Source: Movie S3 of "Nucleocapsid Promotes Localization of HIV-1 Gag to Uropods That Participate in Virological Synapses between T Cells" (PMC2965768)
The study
The authors examine where the HIV-1 structural protein Gag is found in polarized T cells, which have a leading edge at the front and a protrusion called a uropod at the rear, and what this means for contact and virus transfer between cells.

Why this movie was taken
It follows living cells as they regain polarity. The cells are P2, a human T cell clone derived from A3.01 and selected for frequent polarized shape. Two days earlier they were infected with VSV-G-pseudotyped HIV-1 encoding Gag-YFP (green). Cell-surface PSGL-1, used as a uropod marker, was labelled live with antibody prelabelled with a red fluorescent reagent (red); overlap looks yellow. Cells were depolarized at 4°C for 30 min, then moved to a 37°C microscope stage; filming began about 5 min later. Single panel, one image every 30 s for 27 min (54 frames). No clock or scale bar is visible in the frames supplied.

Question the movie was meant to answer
How are Gag-YFP and PSGL-1 distributed on the cell relative to each other, and does this change over time after rewarming?

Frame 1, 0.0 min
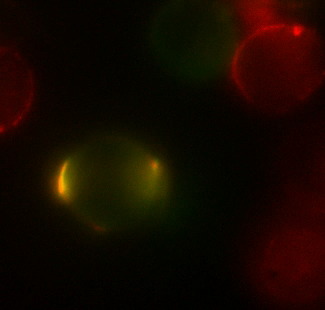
A polarized T cell crawls with an actin-rich leading edge in front and a uropod behind, where myosin II contractility and cortical flow gather proteins such as the adhesion molecule PSGL-1. HIV-1 Gag is made in the cytosol, anchors to the inner face of the plasma membrane through its myristoylated, basic matrix domain, and multimerizes there into budding particles. Chilling has collapsed the polarity, and rewarming lets the cell rebuild it. The test is whether membrane Gag travels with PSGL-1 into a new uropod or is scattered independently of it.

At this point the infected cell is still round, with no clear protrusion or front. Yet its surface is not uniform: Gag-YFP and PSGL-1 already share a dense crescent on one side and a weaker, blurred patch with a small spot on the opposite side. Between them the rim carries little of either, apart from one thin streak that is richer in PSGL-1. So loss of cell shape has not dispersed the two markers, and they are probably held in common patches. The labelling antibody may have helped cluster PSGL-1. Neighbours with PSGL-1 but no evident Gag-YFP are also round, one with an uneven rim and a bright spot, so PSGL-1 can concentrate locally without detectable Gag. Another round neighbour has dim, mostly diffuse Gag-YFP.

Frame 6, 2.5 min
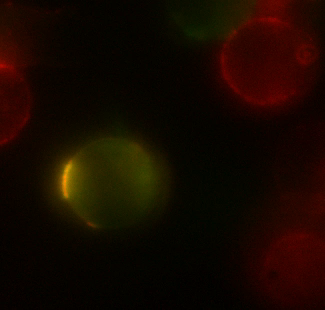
The infected cell has not yet built a uropod, but its membrane patches are already becoming less balanced. The dense crescent keeps its place and its mix of Gag-YFP and PSGL-1, while the spot on the opposite side slides along the rim over about two minutes and then fades. Because the crescent stays put, simple rotation of the cell in the plane is unlikely. Cortical flow restarting with warmth could be carrying the spot, although its fading may only mean it left focus. Gag and PSGL-1 move together in it, which supports a shared patch.

From about 1.5 min the cell also seems to put out a very faint, thin projection of Gag-YFP without evident PSGL-1, first beside the spot and by 2.5 min nearer the top of the rim. It is probably a tentative, out-of-focus pseudopod filled with cytosolic Gag, the first hint of protrusive activity.

A neighbour with diffuse Gag-YFP and very little PSGL-1 label briefly shows a bright Gag patch at its edge, probably as it shifts through focus. A faint PSGL-1 streak lies exactly on that patch, so even in a weakly labelled cell the two markers concentrate at the same place.

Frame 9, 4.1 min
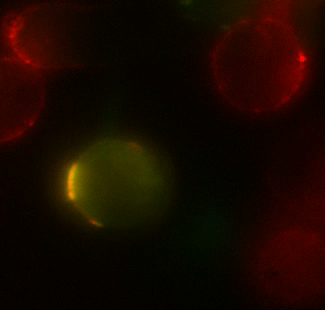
The infected cell is starting to reshape its cortex around the shared Gag-YFP and PSGL-1 domain, though it has no uropod yet. The dense crescent remains intact but straightens as that side flattens, mostly by the last frame. Local actomyosin tension could do this, as could a slight tilt. The small PSGL-1-rich streak beside it persists, and Gag-YFP is now clearer at its outer end. On the rim away from the crescent the faint Gag-YFP projection persists and lengthens to roughly half a cell diameter by 4.1 min, without evident PSGL-1, so membrane low in both markers is probably where the cell is protruding.

The neighbours are changing faster. One carries dense PSGL-1 at one end, with faint sides stretching away from it, and shifts in the direction away from that end. This fits a repolarized cell crawling with PSGL-1 at its rear, though its front is not clear. In another, a small PSGL-1 ring condenses into a bright spot and the stronger rim label switches to that side. A retracting bleb or the cell turning are both possible. Neither has evident Gag-YFP, so PSGL-1 concentration probably does not require Gag.

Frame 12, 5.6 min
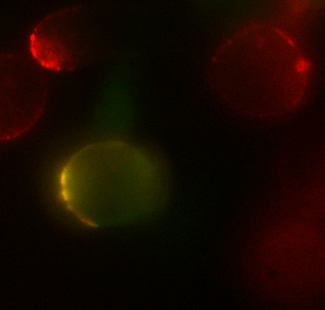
The infected cell is growing a protrusion while its Gag-YFP and PSGL-1 consolidate elsewhere on the rim. The thin Gag-YFP projection thickens into a dim, blurred extension that broadens at its base and reaches nearly a cell diameter by 5.6 min, with no evident PSGL-1. It grows steadily from one place on the rim, so it is most likely this cell's pseudopod, out of focus and filled with cytosolic Gag; an overlapping Gag-expressing cell is the less likely reading.

The dense crescent and the streak beside it become linked into one patchy arc, mostly in the first minute, and both markers lie along it. The opposite patch fades to a faint rim. Patches may be merging by cortical flow, although a focus shift could also reveal membrane that links them. This side now bows outward, so the flattening noted earlier was transient and is weak evidence for sustained tension. No distinct uropod has formed.

The migrating neighbour keeps moving away from its PSGL-1-rich end, where the label compacts into a dense cap, strengthening the reading of a rear pole. In the other neighbour, the bright PSGL-1 spot broadens into a small knob beyond the rim, either a bleb or an early uropod. Neither has evident Gag-YFP, so PSGL-1 polarization apparently proceeds without it.

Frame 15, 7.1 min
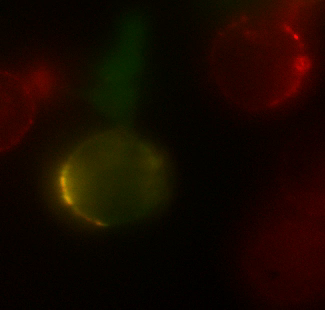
The infected cell's front is now actively searching, while its Gag-YFP and PSGL-1 hold together in one lasting patchy arc. The pseudopod, with diffuse Gag-YFP and little PSGL-1, lengthens past a cell diameter, bends and broadens within a minute. At 6.6 min its base narrows to a neck, and the cell body bulges into that neck, so the two share an outline. Part of the narrowing may be focus, since the pseudopod lies largely in another plane. The body itself stays round and builds no uropod. On the opposite side a faint patch reappears, so its earlier fading was probably at least partly a focus effect, not complete merging into one domain.

In the migrating neighbour, the PSGL-1 cap gives way to a cluster of puncta, then to a blur. The focal plane probably grazed the cap's surface before the cell left focus, showing that PSGL-1 there is clustered. The blur lies nearer the adjacent round cell, so steady crawling away no longer fits.

The other neighbour's PSGL-1 knob alternates between spot and small ring, while rim label strengthens beside it, consistent with polarization around a bleb or early uropod.

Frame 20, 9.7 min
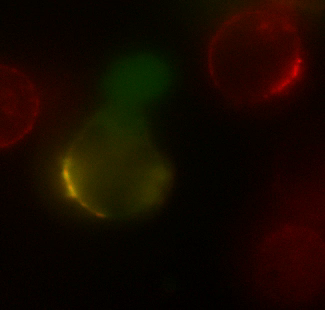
The infected cell is breaking its round symmetry, and the membrane that changes shape is low in both markers. The pseudopod's base widens and from about 8.7 min the body draws out into it as a broad taper, while the dense arc of Gag-YFP and PSGL-1 stays on the flank away from it, still overlapping and now smoother. This looks like a front forming, with the shared domain left toward the rear, though no uropod has formed and the faint opposite patch persists. A dim, Gag-poor area begins to show at the base of the taper, possibly the edge of the nucleus.

The pseudopod meanwhile shortens and rounds into a head joined to the taper by a neck. Its continuous outline and diffuse Gag-YFP, with little PSGL-1, fit cytosol filling a front protrusion of this cell.

In the PSGL-1-only neighbour, the knob condenses to a spot and is absorbed into a dense rim cap. This favours a retracting bleb over an early uropod, and shows PSGL-1 capping in a still-round cell without evident Gag-YFP.

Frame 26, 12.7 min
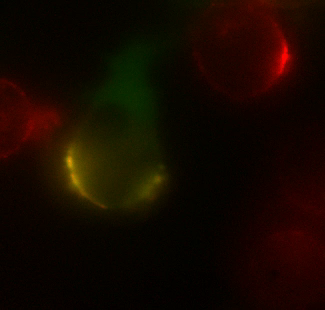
The infected cell is now plainly front-to-back. Its front, filled with diffuse Gag-YFP and little PSGL-1, lies at one end, and the membrane rich in both markers is confined to the other half. Just behind the front a round Gag-poor area becomes distinct by about 11.7 min; it is probably the nucleus, which cytosolic Gag does not fill, sitting toward the leading half. The front's rounded head loses its neck as the body broadens into it, and from about 11.7 min it sends out an irregular projection.

The dense arc stays on one flank, and the opposite patch sharpens in the last minute with both markers still together, though refocusing could explain some of that. The body narrows and its marker-rich end shifts slightly toward the front. No uropod has formed.

In the PSGL-1-only neighbour, the cap compacts by about 11 min, then shifts along the rim as the cell moves away from it, so the cap is probably becoming a rear pole; cell turning may contribute. Beside another PSGL-1-labelled neighbour a broad, blurred patch abruptly brightens toward the infected cell. The neighbour's round rim stays unbroken across it, so it is more likely part of a second cell, perhaps the migrating one that left focus there earlier, than a protrusion.

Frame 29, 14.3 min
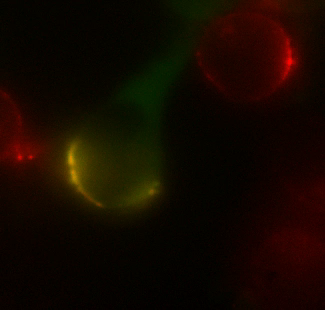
The infected cell is stretching its front while its marker-rich membrane stays behind. The front loses its broad head and draws out into a slender, bent process, ahead of the dark, Gag-poor nuclear area, and one flank still runs continuously from body to front with diffuse Gag-YFP. Its tip reaches the edge of the round PSGL-1-labelled neighbour, near another blurred Gag-YFP cell; the blur cannot establish contact.

The smaller patch shifts modestly along the rim toward the pole opposite the front, mostly after 13.2 min, Gag-YFP and PSGL-1 still together, while the dense arc barely moves. The gap between them narrows but does not close. Rearward cortical flow is a likely cause, though tilt could contribute; no distinct uropod has formed.

The blurred PSGL-1 patch beside the other neighbour swings from its side to below it and resolves into two bright puncta, while the round cell itself moves away from the infected cell. This independent movement fits a separate cell with clustered PSGL-1. The round neighbour keeps its cap but drifts slightly toward it, weakening the earlier rear-pole reading.

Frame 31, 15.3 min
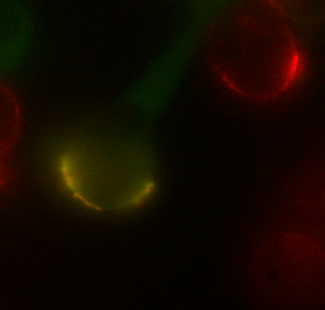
The infected cell keeps a thin front ahead and its Gag-YFP and PSGL-1 toward the opposite pole, but has no distinct uropod. The front straightens into a slender process, and its base ends against the dark, Gag-poor area that caps the body. As the diffuse Gag-YFP along the flank fades, this dark area, probably the nucleus, becomes the main link between front and body. A nucleus entering the neck would displace cytosolic Gag and leave only a thin rim around it.

The dense arc shortens from its front-facing end, mostly in the last 30 s, while its pole end barely moves and remains relatively PSGL-1-rich. The smaller patch sharpens with both markers together, though a gap persists. Rearward cortical flow fits, but the retreating end also blurs, so tilt may exaggerate it.

A blurred cell with Gag-YFP but no evident PSGL-1 label enters nearby within 30 s, and it too has a darker interior. The round neighbour moves toward its PSGL-1 cap while the lower rim gains label, so that cap is probably not its rear. The PSGL-1 puncta beside the other neighbour swing away from the infected cell, with no lasting contact evident.

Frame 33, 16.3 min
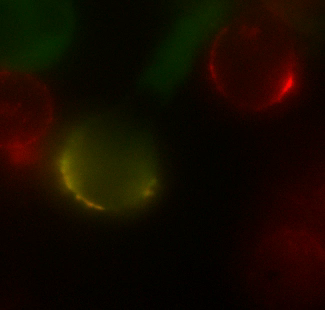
The infected cell's rear body has rounded up again, and its front now appears joined to it only by a dim, narrow neck. Within 30 s the bright near end of the front shifts away from the body. The space between is not empty: it holds a rounded, Gag-poor area with signal slightly above the surroundings, ending in a concave edge on the front. This is probably the nucleus pushed into the neck and displacing cytosolic Gag, and not a gap between two cells, although the faint outline is hard to follow at 16.3 min.

Gag-YFP and PSGL-1 are not merging further at one pole, and there is no uropod. The dense arc holds its place and regains a blurred front-facing end, so the shortening noted earlier was probably largely a focus effect. The smaller patch blurs, then reappears as a shorter, punctate cluster with both markers still together. Its pole-facing end has faded, widening the gap, which weakens the case for continuous cortical flow.

In the round neighbour, the PSGL-1 cap and the weaker streak opposite shift the same way around the rim, mostly in the first 30 s, suggesting the cell is turning. The other PSGL-1-labelled neighbour reverses toward the infected cell with the blurred, PSGL-1-rich patch beneath it; contact is not evident.

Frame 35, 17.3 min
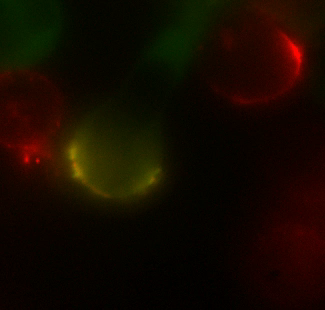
The infected cell is passing its nucleus forward while keeping its Gag-YFP and PSGL-1 in paired membrane domains behind. The dark, Gag-poor area enlarges in the neck, and by 17.3 min faint Gag-YFP flanks run along both sides of it from the body to the front, which sits on it like a cap. The front's base lies farther from the body because the nucleus now occupies the space. No uropod has formed.

The smaller patch lengthens along the rim toward the dense arc, mostly in the first 30 s, and faint membrane label now nearly bridges the gap. The widening in the last note was therefore probably largely a focus effect, though renewed cortical flow could contribute. The arc's flank end becomes brighter and knobby with both markers, while its pole-end label dims, so the dense material is not simply draining into the pole.

The round neighbour is turning: its PSGL-1 cap, weaker rim streak and fainter patch all travel the same way around the cell. Cap position therefore says little about its direction of polarity. The other PSGL-1-labelled neighbour moves toward the infected cell, which shifts the same way. Two PSGL-1 puncta sharpen again in the patch beneath it, suggesting a persistent structure; contact is not evident.

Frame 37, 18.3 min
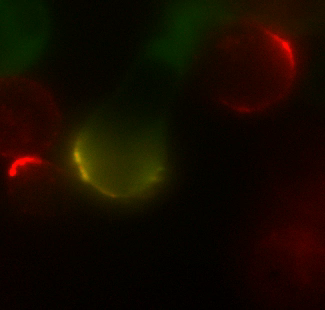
The infected cell keeps one continuous outline, with its front ahead, a large Gag-poor nuclear area in the waist and its Gag-YFP and PSGL-1 behind, still without a uropod. Faint Gag-YFP now borders the dark area clearly on both sides. The dense arc thins and straightens and its tail reaches slightly nearer the pole, while the smaller patch blurs. Tilt could explain both, so convergence is not established.

The structure between the infected cell's arc and the PSGL-1-labelled neighbour proves to be a second cell. Within 30 s the two puncta are replaced by dense clumps, which by 18.3 min form a continuous PSGL-1 cap. The cap bows toward that neighbour, and a faint outline extends from the cap's other side, so it probably belongs to a cell rising into focus; a large bleb is less likely. Such rapid brightening owes much to focus, not new PSGL-1 recruitment.

In the round neighbour the PSGL-1 cap moves farther around the rim, mostly in the first 30 s, but the weaker streak barely follows. In-plane turning alone no longer suffices; tilt or cap sliding probably contributes.

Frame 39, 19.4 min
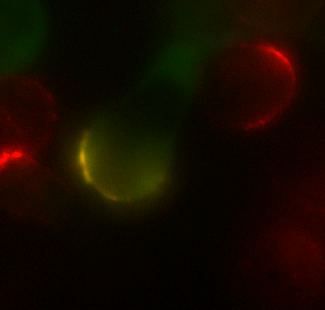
The infected cell keeps Gag-YFP and PSGL-1 in the same membrane domains and remains without a uropod. The dense arc stays on its flank and sharpens into a smoother, longer curve at its front-facing end. The PSGL-1-rich tail near the pole persists, while the smaller patch blurs into a diffuse, Gag-rich haze in the last 30 s. One side sharpening as the other blurs suggests a tilt, not transfer of material between them. Ahead of the body the nuclear area stays dark between two Gag-YFP flanks that run into the front, and the front shortens and shifts slightly back toward the body, so polarity is set but the cell is not yet advancing.

In the neighbour beside the arc, the PSGL-1 cap breaks into puncta within 30 s, then moves away from the infected cell. The cap is therefore clustered, and the broader faint outline below it strengthens the second-cell reading. Contact with the infected cell is not evident.

The round PSGL-1 neighbour drifts toward the infected cell, its cap and weaker streak turning the same way, so whole-cell turning again explains much of the cap's movement.

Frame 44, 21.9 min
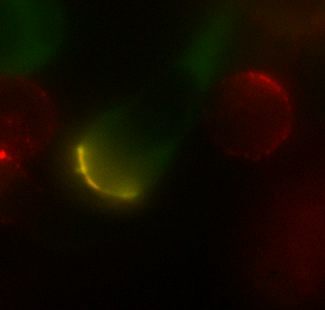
The infected cell is now gathering its Gag-YFP and PSGL-1 into one cap at the pole opposite its front. The smaller patch sharpens into knobs by 19.9 min, links with the arc along the pole, and then its outer end moves steadily poleward, fastest in the last 30 s. Both markers stay together, leaving a compact crescent with a small outward bump. Refocusing probably explains the early sharpening, but the progressive shortening fits rearward cortical flow collecting membrane patches. In other work such capping depends on myosin II-driven rearward actin flow (PMC3399408).

The flanks meanwhile straighten into a taper of diffuse Gag-YFP with little PSGL-1, so the cap resembles a forming rear, though no distinct uropod projects. The flanks continue around the Gag-poor nuclear area into the front, which narrows to a stalk. So the front was in place, and the nucleus forward, before the rear membrane closed up into a cap.

The round neighbour moves away from its PSGL-1 cap, which dims while punctate label becomes visible around more of the rim, probably partly through a focus change.

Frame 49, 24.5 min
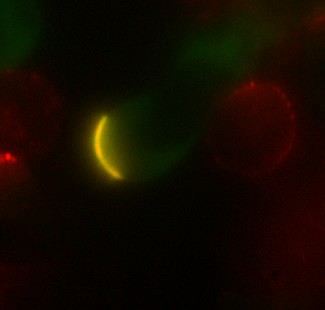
The infected cell now behaves like a polarized, moving T cell, with its Gag-YFP and PSGL-1 cap trailing. The cap finishes compacting by about 22.9 min, losing about a fifth of its length in the minute before as its outer end draws poleward and the small bump disappears. It then keeps a similar length but becomes brighter and smoother, with both markers still together. Rearward cortical flow packing membrane patches could explain this, although sharper focus probably adds to the brightness.

From 23.4 min the cap and body shift toward the front, fastest in the last minute. The front meanwhile swings, splits into a rounded head and a side branch by 23.9 min and spreads into a broad lobe, joined to the body by flanks on both sides of the dark nuclear area. Front and rear now advance together, so rear retraction has joined a front that was already protruding. The rear remains a broad, blunt cap, without a narrow projecting uropod.

The round neighbour's PSGL-1 cap fades into scattered rim puncta, so a stable pole is not established there.

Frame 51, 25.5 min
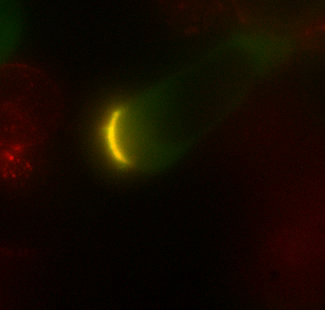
The infected cell is clearly polarized and migrating, with its shared Gag-YFP and PSGL-1 cap at the trailing end. Its lobed front reaches farther ahead, while the cap follows, mostly in the last 30 s, so the cell elongates. Nearly straight flanks run from the cap to the lobe on both sides of a sharply outlined, oval Gag-poor interior, which is almost certainly the nucleus lying between the front and a cytoplasm-filled rear. PSGL-1 falls off steeply just ahead of the cap, while diffuse Gag-YFP continues along the cell, so only the membrane-concentrated Gag is confined to the rear.

The cap shortens by about a tenth as the rear narrows, with both markers still together. Actomyosin contraction at the rear could be packing the membrane this way. By 25.5 min a tiny point projects outward from the cap's middle, perhaps an early uropod or retraction fibre, but one frame cannot decide.

The round neighbour leaves focus. In the neighbour behind the infected cell, PSGL-1 clumps resolve into scattered puncta without evident Gag-YFP, probably a surface view of a clustered cap.

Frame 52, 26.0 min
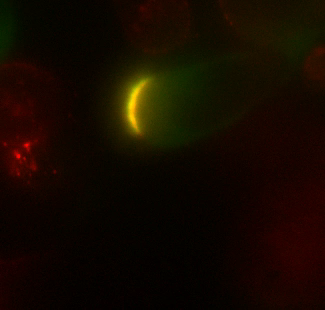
The infected T cell keeps migrating with its shared Gag-YFP and PSGL-1 cap at the rear. Within 30 s the cap advances by more than half its own length toward the front and swings slightly, while the dim lobe also lies farther ahead and both faint flanks still join them. Rear and front moving together again supports one continuous cell, probably with actomyosin contraction pulling up the rear as the front extends. The lobe fades, so the extent of its advance is uncertain.

The cap keeps about the same length and both markers, so the Gag domain survives fast movement without dispersing. Gag-YFP slightly fringes its outer edge and PSGL-1 its inner edge; this is the reverse of their membrane sides, so cell movement between exposures or channel misalignment is likelier than real separation.

The tiny point noted at 25.5 min is gone, so it was not a stable uropod. In the neighbour behind, PSGL-1 remains in rearranging puncta without evident Gag-YFP.

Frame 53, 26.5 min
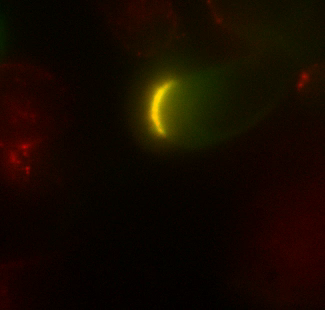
The infected T cell is still migrating with its shared Gag-YFP and PSGL-1 cap at the rear. The cap follows the front by roughly 40% of its own length in 30 s, somewhat less than in the previous interval, and keeps its length and curvature, so the domain moves as a coherent unit. The lower flank still curves forward from it, but the lobe is now too faint to locate the front.

The marker fringes seen at 26.0 min have nearly gone. A fixed channel misalignment would have persisted, so movement between exposures is the likelier cause, and Gag and PSGL-1 remain together.

Ahead, two PSGL-1 puncta without evident Gag-YFP sharpen on another cell, probably through focus; contact is not evident.

Over the movie, then, Gag and PSGL-1 began in shared, separated patches and gathered into one rear cap, probably by cortical flow. A narrow uropod never clearly formed, and their co-movement in this one cell does not show that they bind each other.

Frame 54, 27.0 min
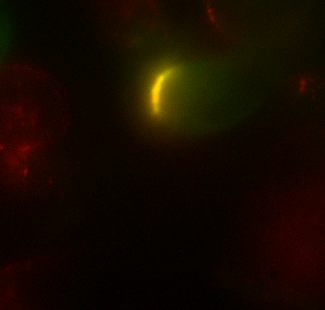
The infected T cell stops advancing steadily and its rear swings sideways, with the shared Gag-YFP and PSGL-1 cap still at that end. The cap shifts by about a quarter to a third of its length toward one flank, with almost no forward progress, and the opposite flank follows, so the rear is moving and not just the patch. The neighbour behind barely moves, which argues against stage drift. The cell is probably turning or repositioning its rear; the front is too faint to tell whether it has changed direction.

The cap also looks slightly shorter, by less than a tenth, and the end it loses leaves a blurred halo, so tilt out of focus is likelier than further compaction or loss of Gag. Its ends differ slightly, one richer in Gag-YFP and the other in PSGL-1, but the two still largely overlap.

The movie ends with a shared rear cap, blunt and behind the nucleus, and no narrow uropod. PSGL-1 puncta ahead dim, probably through focus, and no contact is evident.

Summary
HIV-1 Gag anchors and multimerizes on the inner face of the plasma membrane. When a T cell polarizes, actomyosin contraction and cortical flow can carry membrane patches to its rear. At 0 min the infected cell is round, but Gag-YFP and PSGL-1 already share a dense crescent and a weaker opposite patch. From about 1.5 min a faint projection appears at the rim; by 5.6 min a pseudopod nearly a cell diameter long has grown, filled with diffuse Gag-YFP and little PSGL-1. It becomes the cell's front. From about 11.7 min a round Gag-poor area, probably the nucleus, lies just behind it and moves into the neck between front and body; the dark gap at 16.3 min is best read as this nucleus and not as a break between two cells. Meanwhile the marker-rich domains shift, blur and reappear together, partly through focus and tilt, without lasting convergence. Between about 20 and 22.9 min the smaller patch links with the arc and draws poleward, leaving one compact cap. From 23.4 min the rear advances with this cap behind, fastest near 26 min, and at 27 min it swings sideways. Cortical flow probably drives the gathering, as it does in other capping (PMC3399408), though neither actin nor myosin was imaged.

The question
Gag-YFP and PSGL-1 largely overlap in the membrane patches of the infected cell throughout, and what changes is where those patches lie. They begin separated (0 min), remain so through 9.7 and 16.3 min, and become one cap at the rear of a polarized, moving cell (24.5 to 27.0 min). Overlap is incomplete: small stretches are richer in one marker, and diffuse Gag-YFP fills the front, where PSGL-1 is low.

The movie answers this partly: co-distribution and change over time are clear, but in one cell and one focal plane. The rear is a blunt cap behind the nucleus, not a narrow projecting uropod. The movie cannot show whether Gag binds PSGL-1, follows it, or rides the same flow independently.

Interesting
1. Gag-YFP and PSGL-1 share patches before polarity is visible, and a faint PSGL-1 streak also marks a Gag patch on a weakly labelled neighbour (1.0 min). Preassembled patches may be what polarization later gathers; other work reports that PSGL-1 copatches with Gag before polarization (PMC3399408). Antibody may cluster PSGL-1, but the companion movie without antibody also starts with Gag patches that gather at a rear, so antibody is not needed for Gag's part. Test PSGL-1's part with monovalent Fab, imaging before and during chilling, and multimerization-defective Gag.

2. The front comes first. The pseudopod is clear by 5.6 min and the nucleus has moved toward it by about 12 min, well before the cap compacts (about 20 to 22.9 min) and the rear advances (from 23.4 min). Closing up the rear may be the late step that turns a protruding cell into a moving one. Confidence is good for the order in this cell and low as a rule; other migrating cells can start from either end, depending on the cue (PMC5863766). Test in many cells by volumetric imaging with actin, myosin and nuclear reporters, and with myosin II or ROCK inhibitors.

3. A round neighbour without evident Gag-YFP forms a PSGL-1 cap that fades to scattered puncta (21.9 to 24.5 min), while the infected cell's cap persists. Gag lattices might stabilize a cap, but focus could explain the difference, so confidence is low. Compare cap lifetimes in three dimensions with wild-type, multimerization-defective or no Gag.

